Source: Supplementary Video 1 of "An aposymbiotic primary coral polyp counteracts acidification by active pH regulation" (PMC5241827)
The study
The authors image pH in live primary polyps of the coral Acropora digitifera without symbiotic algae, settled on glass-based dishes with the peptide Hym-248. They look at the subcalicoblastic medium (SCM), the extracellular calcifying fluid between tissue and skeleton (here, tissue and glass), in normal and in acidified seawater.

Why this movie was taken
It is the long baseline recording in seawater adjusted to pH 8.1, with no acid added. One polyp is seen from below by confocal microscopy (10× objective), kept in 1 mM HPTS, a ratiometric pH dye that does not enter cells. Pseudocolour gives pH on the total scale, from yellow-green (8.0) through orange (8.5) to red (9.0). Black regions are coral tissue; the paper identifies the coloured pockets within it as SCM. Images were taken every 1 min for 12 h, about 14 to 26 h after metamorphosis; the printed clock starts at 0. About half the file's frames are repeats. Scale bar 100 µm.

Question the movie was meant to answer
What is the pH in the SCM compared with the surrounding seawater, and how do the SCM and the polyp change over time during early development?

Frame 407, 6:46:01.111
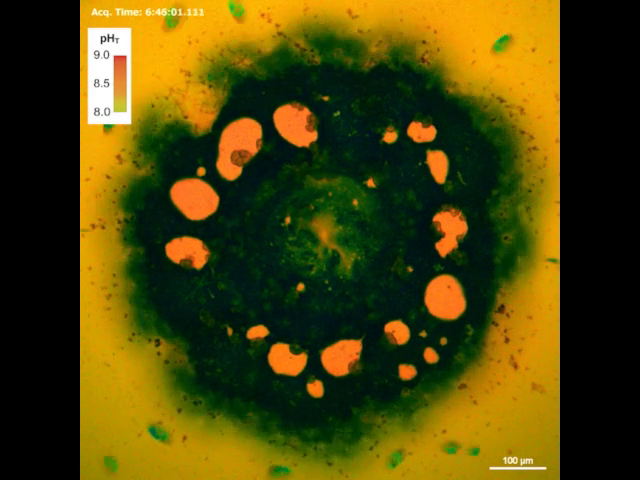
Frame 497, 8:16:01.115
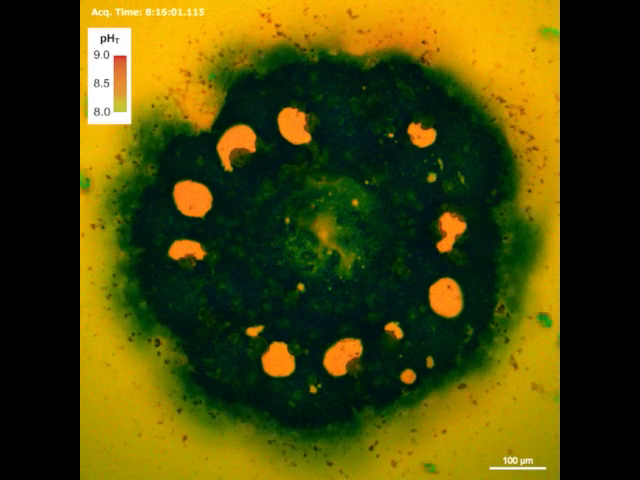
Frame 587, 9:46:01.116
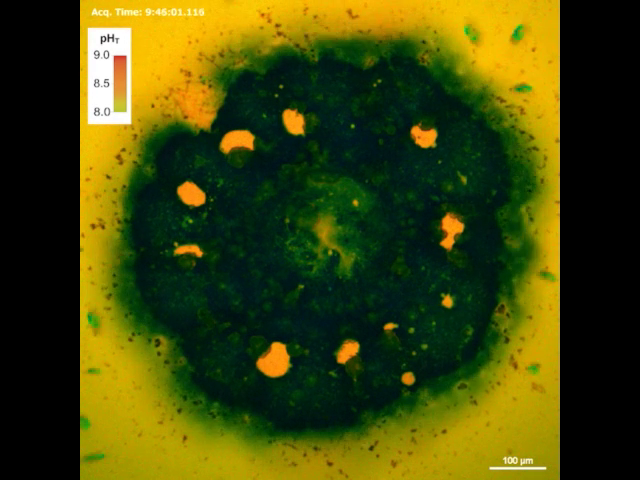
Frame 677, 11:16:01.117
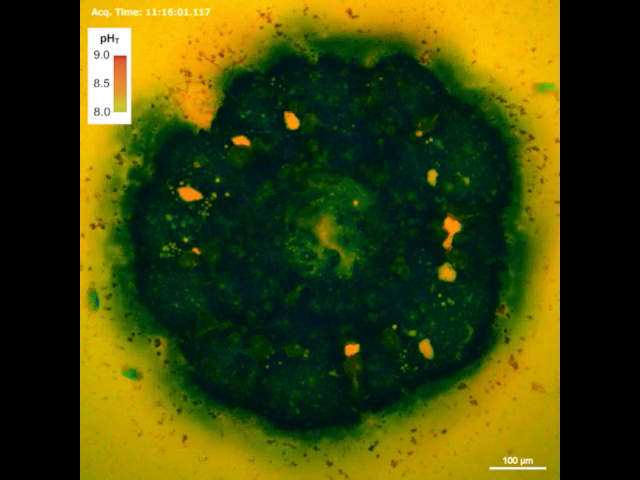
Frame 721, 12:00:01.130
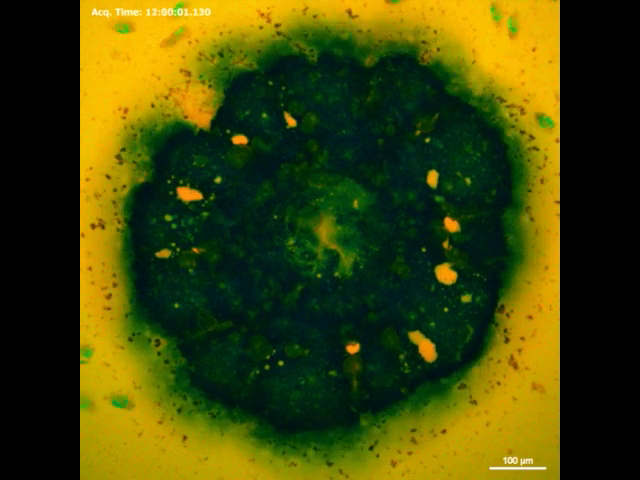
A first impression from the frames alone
One SCM pocket empties and refills about every 30 minutes. Seen: after hours of slow decline, this pocket repeatedly loses about half its area within minutes (near 10:02, 10:30, 10:58 and 11:30) and then refills, while caps beside dark bodies do not cycle visibly. Known: contraction and recovery of small SCM pockets has been proposed to move fluid in this species (PMC5627507). The regular period and fast-loss, slow-recovery shape add to that. Inference: this looks like a relaxation oscillator, in which fluid builds up until a seal opens or local cells contract.

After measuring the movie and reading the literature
One coral fluid pocket empties quickly, refills slowly
In one newly settled coral polyp, one fluid pocket where skeleton will form lost about half its visible area within minutes four times in two hours and partly or fully regained it over the next 20-30 minutes, which none of ten other traced pockets did repeatedly.

No test here can say why the pocket empties: leak, contraction and pressure are unmeasured, and the test for a regular period was not significant (p=0.06).

A newly settled coral holds alkaline fluid between its lower tissue and the glass, where skeleton forms. The first reader noticed one left-flank pocket that empties and refills late in a 12-hour movie. The pixels confirm four such events in this one pocket. From 10:00 it lost 43, 45, 37 and 61% of its area in 4-8 minutes each, then regained 52, 61, 133 and 59% of the loss over 20-30 minutes. Frame-to-frame noise in a steady pocket is 3.6 pixels, other edges stay sharp, and the image does not drift. Falls are faster than rises (p=0.02).

Two parts of the description need correcting. The pocket grew until 7:14 and showed sudden losses from 5:42. Nor is it a clock: intervals were 92, 28, 64, 32, 40, 30, 26 and 34 minutes, and small setbacks interrupt two rises. 'About 30 minutes' describes three intervals.

Sudden loss is common here; refilling is not. After 9 hours the ten other boxes show 24 sudden losses, of which two small ones regained at least half, and none did so repeatedly. Losses in the target do not track the polyp margin in three sectors, nor significantly those of other pockets. Core colour hardly changes at most drops, which suggests loss rather than exchange with seawater. A change of shape at constant volume is not excluded. The core dimmed at the deepest drop only.

The source paper plots pH, not area. Its Figure 1g follows what appears to be this same pocket but stops at 18 hours, before the first sudden area loss. One published pH dip, near 16.8 hours, occurs without area loss. Two acid-treated movies do not show repeated cycling; one has sudden collapses with partial regain.

Contraction and recovery of such pockets, called periodic pulsing, is already published for this species (PMC5627507), with one small pocket contracted by 20 minutes and recovered by 60. What is added is an area trace of four successive cycles with a fast-fall/slow-rise shape in a larger pocket, from one pocket in one polyp. It is a new case of a known kind. Fast z-stacks with a leak tracer would decide the mechanism.

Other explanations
- Focus or stage drift (under 3%): against, other edges equally sharp, registration stable.
- Threshold, display or repeated-frame artefact (under 3%): against, three thresholds agree, crops show a changed outline.
- Whole-polyp contraction (about 7%): against, no margin correlation in three sectors and no significant synchrony. For, some other pockets also lose area near 10:00 and 10:30, and the margin measure is noisy (2.9-4.6 px SD).
- Change of roof height or shape at constant volume (about 15%): not excluded, no z-stack. Core brightness fell at the deepest drop only.
- Transfer to adjacent small pockets (about 15%): bright pixels around the target before and after the last four drops were 110->142, 292->293, 378->399 and 270->313, small against the loss, but dim spread would be missed.
- Irregular stepwise shrinkage with rebounds, not an oscillator (about 40%): for, irregular intervals, setbacks, AR(1) p=0.06, 24 similar drops elsewhere of which 2 rebounded. Against, four successive slow rises and sign-flip p=0.02.
- Same event as the published pH dip (under 10%): against, at the 2:50 dip in this pocket area was 718-697-721-733 px. One dip only.

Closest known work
PMC5627507 (opened) is the nearest: same species and stage, calcein dye. It reports 'periodic pulsing activity' of SCM pockets. One small pocket (about 10 um) had contracted by 20 min and recovered by 60 min; contraction was seen in all small pockets, while large ones did not disappear over several hours. It suggests fluid movement. LEFT AS NEW: four successive cycles traced by area in one pocket about 45 um across (earlier about 85 um), the fast-fall/slow-rise shape, and no area change at one published pH dip. Its movies and figures were not viewed, so they may already show such cycles.

PMC5241827 (opened, the source): pH oscillations and drops, no area.

PMC8664257 (opened in part): Hydra spheroids inflate osmotically, rupture and deflate, from large slow to small fast cycles. Similar shape, different cavity and osmotic setting.

PMC3103511 (listing only): pH under coral tissue. PMC8445475 (listing only): cavity coarsening theory.

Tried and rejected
- Automatic tracking suggested early cycling pockets near (327,110) and (405,331). Crops showed touching pockets joining and splitting at the threshold, so these were dropped.
- Link to other pockets' losses: not significant. Link to margin movement in three sectors: none.
- Regular period: AR(1) p=0.06; interval CV 0.53 overall.
- Area-pH coupling in the published Video 3 oscillating pocket: r=0.10 in the second half, no abrupt losses.
- Positive control: Video 4 has abrupt losses visible in crops and found by the same kind of measure (left pocket about 1,360 to 290 px near file frames 97-109, partial regain to 458). They follow acid and are not shown to repeat as cycles, apart from irregular small pockets.
- Search for fluid around the target: small or no gain.
- An earlier count using an absolute 40 px rebound was unfair to small pockets and was replaced by a relative rule, which raised rebounding pockets after 9 h from 1 to 2.

